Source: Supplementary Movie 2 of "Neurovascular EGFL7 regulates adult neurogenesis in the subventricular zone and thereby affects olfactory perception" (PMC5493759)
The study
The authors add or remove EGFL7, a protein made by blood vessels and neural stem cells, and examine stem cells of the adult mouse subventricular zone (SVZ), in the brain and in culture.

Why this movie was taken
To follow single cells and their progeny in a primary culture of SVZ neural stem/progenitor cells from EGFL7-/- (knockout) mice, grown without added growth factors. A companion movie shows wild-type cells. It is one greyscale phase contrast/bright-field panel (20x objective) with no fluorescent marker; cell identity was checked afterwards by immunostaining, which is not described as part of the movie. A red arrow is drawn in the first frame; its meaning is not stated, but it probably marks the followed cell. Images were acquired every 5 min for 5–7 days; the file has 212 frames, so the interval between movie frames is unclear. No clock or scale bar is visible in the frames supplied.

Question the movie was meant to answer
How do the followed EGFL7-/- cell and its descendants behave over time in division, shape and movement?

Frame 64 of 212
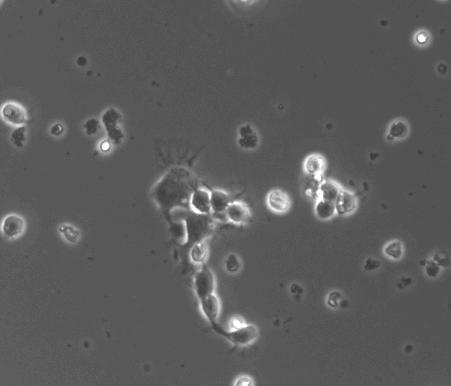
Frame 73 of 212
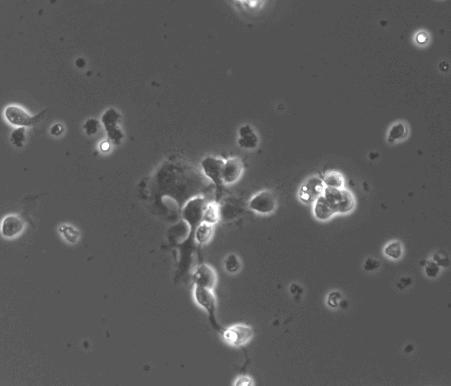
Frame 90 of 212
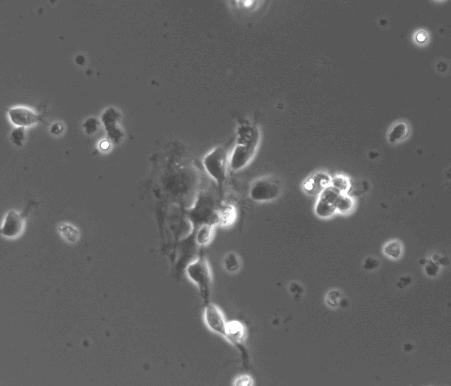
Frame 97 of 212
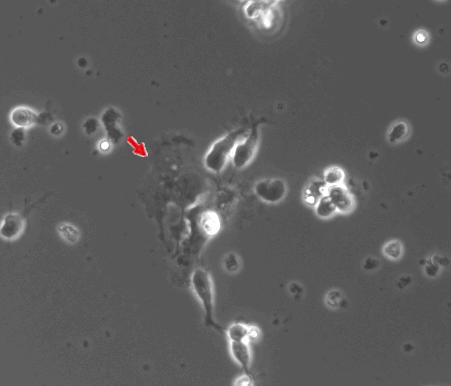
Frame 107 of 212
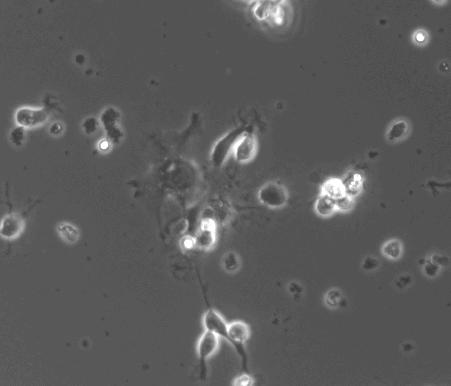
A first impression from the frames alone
A flat, apparently resting cell re-enters the cycle and its lineage then cycles faster. Seen: the cell stayed broadly spread without visible division for about 50 frames and divided at 113-114. Its daughters divided after 32-36 frames, and later generations after about 23-31. Known: slow astroglia-like SVZ stem cells can enlarge, activate and produce faster-dividing progeny. Inference: this may be a quiescence-to-amplification transition occurring without added growth factors. The shortening is mainly one step: the last two generations overlap in cycle length (23-31 and 24-28), so it may be a plateau rather than continued acceleration. Whether EGFL7 loss causes it is not shown here.

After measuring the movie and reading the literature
A resting-looking stem cell divides again
In this knockout culture one flat, inactive-looking cell waited at least 49 movie frames, then divided and founded a family whose cells divided every 23-36 frames, which is the same restart the authors made the movie to show.

The first reader's description holds for one cell in one clone. In this EGFL7 knockout colony, the arrowed thin cell stays spread with a single nucleus in every frame from 64 to 112, pulls in at 113, and is two cells at 114. A halo measurement agrees only in part: mean brightness separates its mitosis from the wait, but two other scores do not. The single nucleus is the evidence that counts.

The wait may be longer than stated. A dark cell in the same place can be followed back towards frame 33 and perhaps to the division at 12-13, but crowding at 51-57 leaves a gap. The interval is at least 49 frames and possibly about 100.

The 2 daughters divide after 32 and 36 frames. The 4 granddaughters take 23, 27, 25 and 30-31, and 7 cells in the next generation take 24 to about 32. If there is a step down, it is small and single: the slowest granddaughter lies within reading error of the faster daughter, and the last two generations overlap. One interval before the pause was about 23 frames, so the later pace is not new to the clone.

The biology is probably the ordinary order of this culture, in which slow astroglia make faster astroglia, which make amplifying progenitors. Whether the cell had left the cycle or only had a long G1 is untested; a referee raised a related objection. A second flat, vacuole-filled cell in the colony shows no division to the end, so being flat does not predict re-entry.

The wild-type movie contains very flat cells with no division seen, as the authors say, but also one spread cell that divides at 116-117 after about 38 frames. With one clone per genotype, the movies cannot assign the effect to EGFL7.

The paper already reports the main event. The legend says that one flat cell re-entered the cycle and produced neurons, Results and Discussion repeat the re-entry, and Fig. 2r draws a long branch followed by shorter ones, apparently for another clone. The reply to referees gives 2-3 days before re-entry, only in the mutant. What remains is a set of intervals for one clone and no sign of continued acceleration, a small addition, so I score it low. A useful test would be several knockout, rescued and wild-type clones at the original 5-min rate with a G0 reporter.

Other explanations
1. One slow cell cycle, not quiescence. For: growth before division is a hallmark of slow cells in this assay, and 1 wild-type spread cell waits about 38 frames and divides (alternate frames before 106, two nuclei possible at 76, so continuity is by eye from 78). Against: the knockout wait is longer. About 45%.
2. Missed division between 64 and 113. For: frames may be 34-48 min apart and rounding can be missed. Against: one nucleus throughout. Under 5%.
3. The speeding up is chance or a return to the earlier rate. For: only 2 daughters, a 1-2 frame gap between the closest daughter and granddaughter, one pre-pause interval of about 23 frames, no shortening after the first step. Against: both daughters are nominally slower than all 4 granddaughters. About 45% that there is no repeatable daughter-to-granddaughter change.
4. Lineage swap in the crowded sheet. For: late cells overlap and are unlabelled. Against: the first 6 post-pause divisions are separable. About 10% for the early tree, higher for the last generation.
5. Caused by loss of EGFL7. For: the authors' statement about more than 1,500 clones in other settings. Against: not testable from one clone per genotype. Cannot tell from the movies.

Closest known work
Nearest: PMC5493759 (source, opened): same cell, same re-entry, and a tree with a long branch then shorter ones. Left as new: frame-counted intervals for this one clone, and the lack of further shortening after the first step.
PMC4779908 (opened, review of live imaging of adult neural stem cells): in mitogen-free adult SVZ culture, slow-dividing astroglia produce fast-dividing astroglia and then amplifying progenitors with up to five rounds. Same slow-to-fast sequence, in normal cells; the passages read do not describe restart after a flat resting phase without mitogens.
PMC4759590 (opened in passages): time-lapse and FUCCI show that age-related lengthening in activated SVZ stem cells lies in G1, with growth factors present. A different question, but it supports the long-G1 rival.
PMC10854430 (search abstract only): zebrafish stem cells imaged through quiescence-division phases; different animal and setting.
PMC3600494 (Ponti 2013) could not be opened. Costa 2011 and Ortega 2011, cited as the original assay, were not read.

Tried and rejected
Looked for a missed division of the flat cell by viewing every frame 64-112: none found. The halo measurement was not relied on: only one of its three scores separates this cell's mitosis from interphase, and some real divisions show no rounding. Tried to find the flat cell's birth: ambiguous at 51-57. Looked for continued acceleration: the last two generations overlap, so rejected. Looked for the same event in wild type: 1 spread cell divides at 116-117, but it was not as flat or as long-paused; wild-type generation times were not measured. Could not convert frames to hours. The lineage reading is manual, by one reader.

